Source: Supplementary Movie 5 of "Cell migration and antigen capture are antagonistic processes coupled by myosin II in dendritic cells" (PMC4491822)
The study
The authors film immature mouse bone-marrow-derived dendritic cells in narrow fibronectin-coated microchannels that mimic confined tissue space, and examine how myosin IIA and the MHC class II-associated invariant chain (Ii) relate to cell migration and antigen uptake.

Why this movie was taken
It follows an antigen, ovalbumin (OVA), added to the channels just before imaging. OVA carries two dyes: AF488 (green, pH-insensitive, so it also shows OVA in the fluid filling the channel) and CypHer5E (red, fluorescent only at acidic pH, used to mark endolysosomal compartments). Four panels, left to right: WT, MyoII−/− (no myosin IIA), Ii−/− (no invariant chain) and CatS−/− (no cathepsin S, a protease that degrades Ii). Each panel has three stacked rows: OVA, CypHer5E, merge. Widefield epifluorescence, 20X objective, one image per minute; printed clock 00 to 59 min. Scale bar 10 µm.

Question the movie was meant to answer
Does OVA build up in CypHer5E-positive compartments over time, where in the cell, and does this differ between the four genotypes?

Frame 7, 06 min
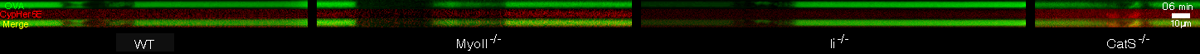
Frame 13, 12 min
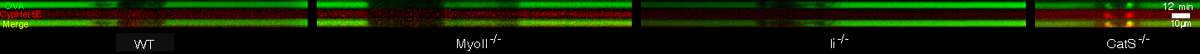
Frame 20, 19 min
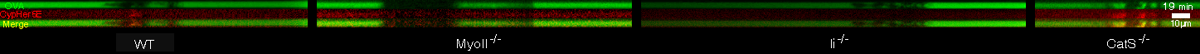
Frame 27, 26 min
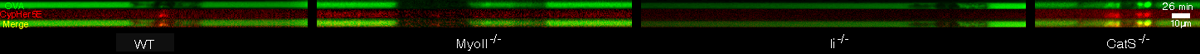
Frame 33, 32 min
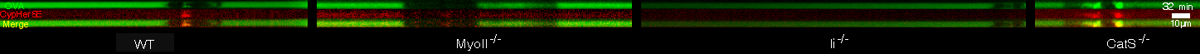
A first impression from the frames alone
A newly captured OVA compartment becomes brighter than the surrounding fluid before it acidifies. Seen: the patch appears at 18 min, outshines the fluid by about 19 min, and remains OVA-dominated while CypHer5E rises over several minutes. Established: simple fluid engulfment should give a vesicle at most the fluid concentration, and in widefield a vesicle shallower than the channel should look dimmer than a full fluid column. Inference: antigen was concentrated early, by rapid water loss from a macropinosome, by receptor-bound OVA (dendritic cells can take up OVA through mannose receptor), by uptake of an aggregate, or by fusion with OVA-loaded vesicles. The comparison is within one panel, so gain differences between panels do not affect it.

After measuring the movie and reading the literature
New antigen pocket brightens and acidifies almost together
In one cathepsin S-deficient dendritic cell (one event), a new antigen pocket rises from just below to about 1.5 times the brightness of the surrounding fluid within two minutes, but its acid signal is already up in the first frame in which it outshines the fluid, so concentration before acidification is not shown.

The stated order fails in the event it was drawn from (0 of 1). The CatS−/− cell barely migrates and holds two OVA-loaded acidic patches on either side of a dark zone, probably the nucleus. Just before 18 min the front moves forward and a third patch appears, bounded by dark bands. It starts at 0.92 of fluid brightness with no CypHer5E signal (z -0.7). A minute later it is 1.13 times fluid and already CypHer-positive (z 7.3), and at two minutes 1.55 times (z 9.7). The brightness excess is real and initially unclipped; later values are lower limits.

What survives is weaker: for about five minutes the patch is OVA-rich (red/green 0.38-0.49, others mostly 0.6-0.87), then catches up as it touches or merges with the older patch. In the same cell, both older patches were red before they exceeded fluid (0 of 2), and in WT the red compartment was acidic from 14 min while at 0.18 of rear fluid (0 of 1). In a sweep, 113 of 116 bright peak-frames were CypHer-positive; the 3 exceptions are two brief, small rear-edge spikes (1.09-1.17x), which count as weak candidates for the claim.

Mechanism is untested. Above-pedestal AF488 doubled over two frames at constant width, by 1.44 and 1.36 per frame against 0.87-1.22 in a control patch. Water loss alone conserves total dye, so it is a poor sole cause. But the neighbouring patch's drop came before this doubling, not during it, so fusion is not demonstrated; and the whole-front total is too noisy to prove a net gain. A depth or focus change cannot be ruled out. An aggregate is unlikely. Receptor binding and dequenching cannot be tested here.

The source's Fig. 7b shows what appears to be this cell and its bright patches without comment. Its figures plot population OVA in CypHer-positive areas (Fig. 7c; Supp. Fig. 6a) or front OVA (Fig. 6; Supp. Fig. 5), not the order within a compartment. The nearest paper opened, PMC9203271, shows macrophage macropinosomes concentrating fluid cargo by about 50% over ten minutes, dependent on acidification. DC concentration of macromolecules by macropinocytosis and mannose receptor dates from 1995 (title cited). What is left is the fast timing of one event in one CatS−/− cell. Dextran co-feeding with imaging every few seconds would settle order and cause.

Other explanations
1) Fusion or exchange with, or forward movement from, the older acidic OVA patch (about 20%): explains OVA and acid together. Against: the neighbour fell 7011 to 4609 before the patch's doubling, then read 5333 and 4568 while it doubled, so timing does not match simple transfer. My first report wrongly called this support. 2) Osmotic shrinkage of one sealed macropinosome (about 15% as sole cause; may contribute): known in macrophages. Against: water loss conserves total dye, yet summed AF488 doubled and width did not visibly fall (near the resolution limit). 3) Receptor-bound OVA (about 7%): known route in DCs (PMC4311620); needs mannan or dextran, cannot be run. 4) Focus or depth change (about 5%): no volume data. 5) Dequenching or proteolysis, or captured aggregate (about 3% together): no aggregate seen ahead; dequenching untestable. Gain is shared within the row; an unknown black level makes fold values approximate.

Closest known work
PMC9203271 (opened, passages; nearest): macrophage macropinosomes shrink to about 20% of volume from 5 to 15 min, dextran intensity up about 50%; shrinkage is abolished by NH4Cl and uses a proton-activated Cl− channel. Same: internal fluid cargo concentrates along with acidification. Different: macrophages, dextran, slower. PMC4311620 (opened, passages; review): OVA and dextran also enter DCs by mannose receptor; it cites Sallusto 1995, whose title says DCs use macropinocytosis and mannose receptor to concentrate macromolecules in the MHC II compartment (1995 paper not opened). PMC9630563 (opened, passages; review): osmotic resolution of macropinosomes. PMC4491822 (source, opened). Left as new: only the 1-2 min timing of one event in one CatS−/− DC.

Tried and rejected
My first report's statements, withdrawn: (a) that the neighbour's loss matched the patch's gain (timing does not); (b) that no frame in this cell is bright and neutral (2 brief rear candidates); (c) that WT is always below fluid: the a check reference ran into the next panel. Redone inside the WT panel: red from 14 min at 0.18-0.82 of rear fluid; against ahead fluid of about 121-128 it is below until about 50 min and about 1.0-1.15 at 53-59 min, i.e. red long before bright. WT late ratios of 1.5 in a check are likewise artefact (window inside the cell). Other checks: aggregate ahead (none); green bleed into red (nucleus and fluid differ over twofold in green, red 81 and 73); windows from frame 22 in a check spanned a neighbour and were dropped. Ii−/− not used because of changing illumination. Cannot be run on these files: dextran co-feed, mannan block, confocal volumes, faster imaging.

